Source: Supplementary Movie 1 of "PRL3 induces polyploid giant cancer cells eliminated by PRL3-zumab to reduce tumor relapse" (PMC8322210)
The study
The authors overexpress PRL3, a phosphatase found at high levels in many tumours, in Chinese hamster ovary (CHO) cells, a line reported to have a relatively stable karyotype. They examine cell and nuclear size, division and response to DNA damage, and also study mouse tumour models and patient tumours.

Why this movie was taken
It is part of the basic description of how PRL3-overexpressing cells behave under standard culture conditions, with no drug. The cells stably express PRL3 tagged with EGFP (CHO-PRL3), so green shows where the tagged PRL3 is; there is no separate DNA or membrane marker. Live confocal imaging (LSM800) in complete medium at 37 °C and 5% CO2. Single panel, a small cropped field of a few cells, 16 frames. Cells were scanned every 15 min over 3 days; no clock is printed, and it is not stated which part of the recording these frames cover or whether every scan is included. No scale bar is visible in the frames shown.

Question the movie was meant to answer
How do cells overexpressing PRL3 go through division, and what becomes of the cells afterwards?

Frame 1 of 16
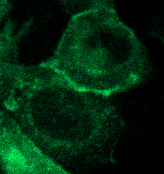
These adherent CHO cells carry EGFP-tagged PRL3, a phosphatase known from other work to be anchored by a prenyl lipid on its C-terminal tail to the plasma membrane and endosomes. Here PRL3 outlines the upper cell, is strongest where that cell abuts the lower one, probably because two membranes lie side by side, and also forms a diffuse pool beside the nucleus, plausibly endosomes or Golgi. Nuclei appear only as regions PRL3 largely avoids, so their outlines can be followed but not chromosomes or DNA content.

Normally a CHO cell copies its genome once, rounds up, separates its chromosomes and cleaves in two with an actomyosin ring; the daughters then seal off and respread. The experiment asks whether cells with excess PRL3 complete this sequence and whether the products stay separate.

Both central cells look like interphase cells: they are spread and angular, with no mitotic rounding or furrow. The lower cell has one broad, oval PRL3-poor nucleus; the upper cell's nucleus lies off-centre, its edge blurred by the adjacent PRL3 pool. The neighbour at the lower corner is much brighter, so PRL3 level or cell thickness in the optical section varies. Whether the large lower nucleus reflects extra DNA, late cell-cycle stage or flattening cannot be told yet.

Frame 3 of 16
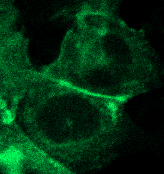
Both cells remain in interphase and are remodelling their edges and shared contact rather than dividing. The PRL3-rich boundary stays continuous while changing from a sagging, kinked line to a smoother, straighter one. Tension along the contact or shifts of the two cell bodies could do this; a new cleavage furrow is unlikely, since the boundary was already there at the start and neither cell has rounded. Whether these are sisters from an earlier division or simply neighbours cannot be told.

The upper cell's free side spreads outward with a fainter, ragged margin, as a thin lamella would, while its opposite edge becomes concave. The lower cell gathers PRL3 in a patch just below the outer end of the contact, probably ruffled or folded membrane.

The lower nucleus keeps its smooth oval outline. In the upper cell the PRL3-poor area now curves around the juxtanuclear pool, suggesting an indented nucleus, though two lobes or nuclei cannot be excluded in one optical section.

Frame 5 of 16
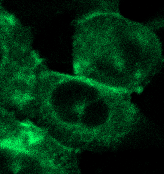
The upper cell is letting go of one end of its contact and gathering into a more compact shape. Its arm along the boundary withdraws, leaving a brief, thin strand like a retraction fibre, and PRL3 concentrates at the retracting corner, probably in folded membrane. By now its outline is rounder, but neither cell has the fully rounded form or dispersed nuclear region of mitosis, so this fits detachment and contraction in interphase; early rounding before division remains possible. The shared PRL3-rich boundary persists, so the cells still abut.

The lower nucleus no longer looks like one plain oval: a small central PRL3 spot, already faintly present earlier, has enlarged and now extends to the nuclear edge, partly dividing a larger from a smaller PRL3-poor area. A deep nuclear fold carrying cytoplasm and membrane, or two closely apposed nuclei, could explain this. In the upper cell, two PRL3-poor areas remain on either side of the PRL3 pool, strengthening the case for lobes or two nuclei.

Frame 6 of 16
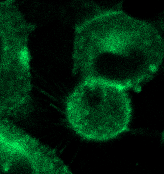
The lower cell has entered mitosis. Within one frame interval it has pulled in its spread margins and become a near-sphere with an even PRL3-rich cortex. In other cells, rounding comes from loosened focal adhesions, a stiffening actomyosin cortex and raised internal pressure. Fine, straight PRL3-positive strands radiate from it across the newly exposed substrate, as retraction fibres do when they keep a rounded cell anchored. Its sharp nuclear outline has gone and PRL3 signal fills most of the interior, so the nuclear envelope has probably broken down. A small PRL3-poor patch near the contact may be chromosomes, but without a DNA marker that is a guess. The earlier nuclear cleft could have been a prophase envelope invagination, though two nuclei remain possible. Detachment or death is less likely, as there is no blebbing and the contact with the upper cell persists.

The upper cell, which I had considered for early rounding, remains in interphase; its PRL3-poor areas now join into one kidney-shaped region cupping the PRL3 pool, favouring a single indented nucleus.

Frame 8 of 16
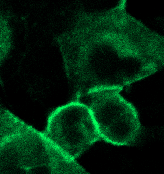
The lower cell has split its cytoplasm and now forms two daughters, confirming that its rounding was mitotic. One frame after the sphere, it was already pinched into two lobes, as expected of an actomyosin ring, with ragged PRL3-positive projections beside them, probably blebs or retracting membrane. The two bodies have since enlarged in the section and press together along one bright, continuous PRL3 boundary, probably their two apposed membranes. Each contains a PRL3-poor area, consistent with a nucleus re-forming after chromosome segregation; a PRL3 streak beside that of the outer daughter may be a fold or trapped membrane. Equal DNA shares cannot be judged.

The daughters are regaining adhesion: one keeps the contact with the upper cell, while the other has spread against the bright neighbour. Furrowing has finished or nearly so, but a thin intercellular bridge would be hard to see, so abscission is unproven. The upper cell stays in interphase, its nucleus still notched around the PRL3 pool.

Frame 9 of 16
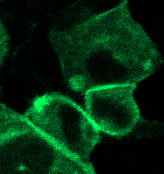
Both daughters are leaving mitosis and flattening back onto the substrate, still as two recognisable bodies. The outer daughter stretches along the bright neighbour and gathers an intense PRL3 patch at its free corner, facing away from its sister. This is probably ruffled, stacked membrane, since in other cells spreading after division often resumes at the poles; a bleb is possible. The inner daughter becomes more angular and lengthens its straight contact with the upper cell.

The sisters peel apart from one side: a wedge opens between them, leaving a shorter contact that is still more than twice as PRL3-rich as the cytoplasm. The wedge shows separate cortices only where they part. It does not show that the cells are sealed from each other, because a thin open bridge could remain along the rest of the contact. Each daughter shows one PRL3-poor area, sharper in the outer cell, as expected of a re-formed nucleus excluding PRL3.

The upper cell loses its strand to the outer daughter and bears a rounded PRL3-positive lobe at that corner, perhaps retracted membrane or a ruffle. Its nuclear notch is shallower, so the indentation was at least partly a changeable deformation.

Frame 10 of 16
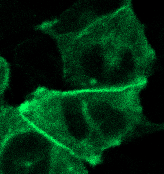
The two daughters now seem to be rejoining into one cell with two nuclei. The strong PRL3 boundary that separated them no longer runs from edge to edge. Within one frame interval it has fallen from more than twice the cytoplasmic signal to about the cytoplasmic level, while the contact with the upper cell stays bright, so a general focus change is a poor explanation. Only a short, faint streak remains between two adjacent PRL3-poor areas, with cytoplasm-like signal beyond its ends. The wedge has closed, and one continuous contact with the upper cell spans both bodies.

Most likely abscission never finished, so a remaining bridge widened and the furrow regressed as the cells spread; fusion of fully separated sisters would look similar. The streak may be leftover partition membrane or endosomes and Golgi between the nuclei. A tilted boundary could still hide two cells, so lasting loss of the partition is the key test.

The upper cell stays in interphase, its nuclear region deeply notched again or two-lobed. The PRL3-rich tip beside its far corner probably belongs to a fainter cell behind it, since a PRL3-rich boundary runs between the two.

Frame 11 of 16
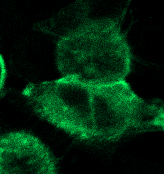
The upper cell is now rounding up, probably entering mitosis. It has pulled in its angular corners, leaving thin PRL3-positive strands like the retraction fibres of the first division. Its notched nuclear region, which had excluded PRL3 strongly, has given way to patchy signal at over half the level of the cell edge, as expected if the nuclear envelope is breaking down. The faint membrane beyond it probably belongs to the cell behind, now partly uncovered. No chromosomes or furrow can be identified.

The divided pair still shares one smooth outline, with no notch between its two PRL3-poor areas, which supports a binucleate cell. However, the streak between them persists and now runs as a thin, straight line from the upper contact almost to the opposite margin. It is only about half as bright as the contact with the upper cell and dimmer than the cytoplasm beside the nuclei, fitting cytoplasm squeezed between two nuclei, but a residual partition remains possible; rejoining is not yet proven.

The bright neighbour has detached from the pair and become rounder, leaving thin strands behind, perhaps pre-mitotic, though it still has a PRL3-poor interior.

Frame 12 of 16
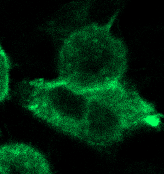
The upper cell has completed its rounding, so mitotic entry is now the better reading. It is nearly circular, about as wide as the lower cell was when it rounded for division, and is held by a tapered PRL3-positive strand. Its PRL3-poor centre is hazy rather than sharply bounded, as expected if the envelope has broken down and chromosomes and spindle occupy the middle, though neither is labelled. No furrow has formed.

In the divided pair, the thin PRL3 line between the two PRL3-poor areas has blurred and dimmed below the surrounding cytoplasm. It no longer looks like a membrane partition, which strengthens the case for one binucleate cell after failed cytokinesis. A tilted partition or a small focus shift could also blur it.

The pair behaves as one spreading body: one end extends a faint lamella, while the opposite tip has pulled in and holds an intense PRL3 clump, probably crumpled membrane left by retraction.

The bright neighbour has rounded further. The part in view has a smooth circular edge and its interior now excludes PRL3 less, so it is probably entering mitosis too.

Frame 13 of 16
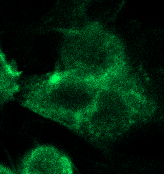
The bright neighbour appears to be dividing. The single large round body at the edge of view has given way to a rounded one about a quarter smaller in diameter, with the edge of a second body beside it, as when the central cell was pinched into two lobes. No nucleus stands out inside, which fits late mitosis, though most of this cell lies outside the field.

The upper cell is losing its round shape with no visible furrow or daughter pair. A thin PRL3-positive process reaches out, and a hazy PRL3-poor area sits beside a thick PRL3-rich crescent. It may have left mitosis without cleaving, contracted only in interphase, or divided along an axis tilted out of this section. In MDCK cells made to express PRL3, spindles often tilt relative to the substrate (PMC10511051), so the last is a real possibility.

Its contact with the divided pair is now a broad, patchy band. Overlapping margins or a focus shift would do this, so it is not evidence of fusion.

Within the pair, PRL3 between the nuclei is stronger again, as an oblique band ending in a spot, but remains less than half as bright as the original partition. Endosomes or Golgi gathered between two nuclei would explain it; surviving membrane is possible.

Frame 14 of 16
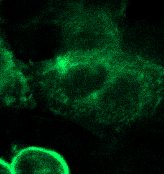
The bright neighbour now looks like two daughters. Two rounded bodies with intense, smooth PRL3-rich cortices press together along a shared PRL3-rich boundary, the same stage the central cell reached after its furrow closed. A contact with an older neighbour cannot be fully excluded at the edge of the field, but the preceding rounding and drop in size make a recent cleavage the better reading.

The divided central pair is flattening and spreading as one body, which again favours a single binucleate cell. Its outer end extends a broad, faint lamella, and the margin on the opposite side of the two nuclei from the upper cell has become thin and ragged. Both PRL3-poor areas persist and look broader, as nuclei do when the cell around them flattens. The PRL3 band between them follows the curve of one nucleus, then fans out into cytoplasm-like signal without reaching the free margin as a line. That fits endosomes or Golgi between two nuclei better than a partition. The spot on the band persists; a midbody remnant is possible, but nothing here identifies it.

The upper cell is faint and blurred and moves along with the pair. No furrow or daughters can be seen, which does not settle whether it was mitotic.

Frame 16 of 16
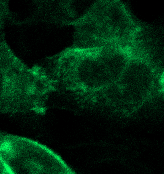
The divided cell ends the movie most probably as one binucleate cell, its cytoplasm rejoined after a furrow that formed but did not last. Two PRL3-poor areas still lie side by side within one spread body. The PRL3 band between them first curved around one nucleus, then thinned to a faint trace while the real cell-cell contact above stayed more than twice as bright. That fits perinuclear endosomes or Golgi redistributing, rather than a partition. The spot fades into this change, weakening the midbody-remnant idea. Binucleation would leave one cell with both sets of chromosomes without nuclear fusion, but DNA content and PRL3's causal role are untested here.

The bright neighbour's probable daughters flatten and respread while keeping an intense PRL3 boundary between them, two intervals after it formed. The central pair had lost its boundary in the same time, so loss is not simply what PRL3 membrane does when sisters respread.

The upper cell regains a sharp contact, briefly shows one oval PRL3-poor area in a small outline, then spreads into an angular shape. No sister is recognisable, but its outline is still only about half as large as before rounding, so exit without cleavage, interphase contraction and a tilted division with the sister out of view all remain open.

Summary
PRL3-EGFP marks the cell cortex, cell contacts and a juxtanuclear pool, probably endosomes or Golgi; nuclei appear as PRL3-poor areas. The lower cell was in interphase (frames 1-5), rounded for mitosis on retraction fibres by frame 6, was pinched into two lobes at frame 7, and formed two bodies with a PRL3-rich boundary by frame 8. These began to respread and peel apart at frame 9. By frame 10 that boundary had fallen from over twice the cytoplasmic signal to about its level, while the contact with the upper cell stayed bright, and one outline enclosed two PRL3-poor areas. Most likely the bridge was never cut, the furrow regressed, and the cell spread with two nuclei until frame 16. The PRL3 band between them dimmed, returned weakly and faded, fitting perinuclear membranes better than a partition. The bright neighbour, mostly out of view, rounded at frames 11-12 and probably divided at frames 13-14; its products still had a bright boundary at frame 16. The upper cell rounded at frames 11-12, then respread without recognisable daughters. If every 15-min scan is shown, rounding to apparent rejoining took about 1 h and the movie 3.75 h, but no clock confirms this, and the largest change, between frames 10 and 11, could span more than one scan.

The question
The movie answers partly. One PRL3-overexpressing cell rounds (frame 6), furrows and makes two bodies (frames 7-8), and starts to respread (frame 9). They then appear to rejoin (frame 10) and remain as a probable binucleate cell (frames 11-16). So this cell could enter mitosis and build a furrow, but apparently could not keep its products separate. A neighbour expressing more PRL3-EGFP probably divided and kept its products apart to the end, so failure is not inevitable. Rejoining is inferred: a tilted partition outside the optical section is not excluded, and nuclei and DNA are unlabelled. The movie cannot show that PRL3 caused the failure, how often it happens, or whether the cell survives, divides again or becomes polyploid, because it follows one division closely, a second only at the edge of the field, and no control cells.

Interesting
First, the failure seems late: two respreading bodies existed before the boundary was lost (frames 8-10). This would point to bridge stability or abscission rather than furrow assembly. The neighbour's boundary, seen two intervals after it formed (frames 14-16), shows that respreading alone need not erase it. Confidence is moderate. Test with labelled histone, membrane and midbody in z-stacks, and photobleach one half to see whether cytoplasm is shared.

Second, the upper cell rounded to about the width of the lower cell's mitotic sphere and lost strong nuclear exclusion of PRL3, then spread with no visible sister (frames 11-16). This could be mitotic exit without cleavage, a division tilted out of the section, or contraction in interphase. Tilted spindles are reported in PRL3-expressing MDCK cells (PMC10511051). Confidence in mitosis is moderate, in its outcome low. Labelled histone in z-stacks would decide.

Third, both cells had notched or subdivided nuclear regions before any division was seen, the lower at frame 5 and the upper through frame 10, where PRL3 signal filled the notch. Membranes clustered at the centrosome may indent the nucleus, or an earlier division may have failed. Confidence in indentation is moderate for the upper cell and low for the lower. Lamin and centrosome labelling, compared with EGFP-only and phosphatase-dead PRL3 cells, would test both.

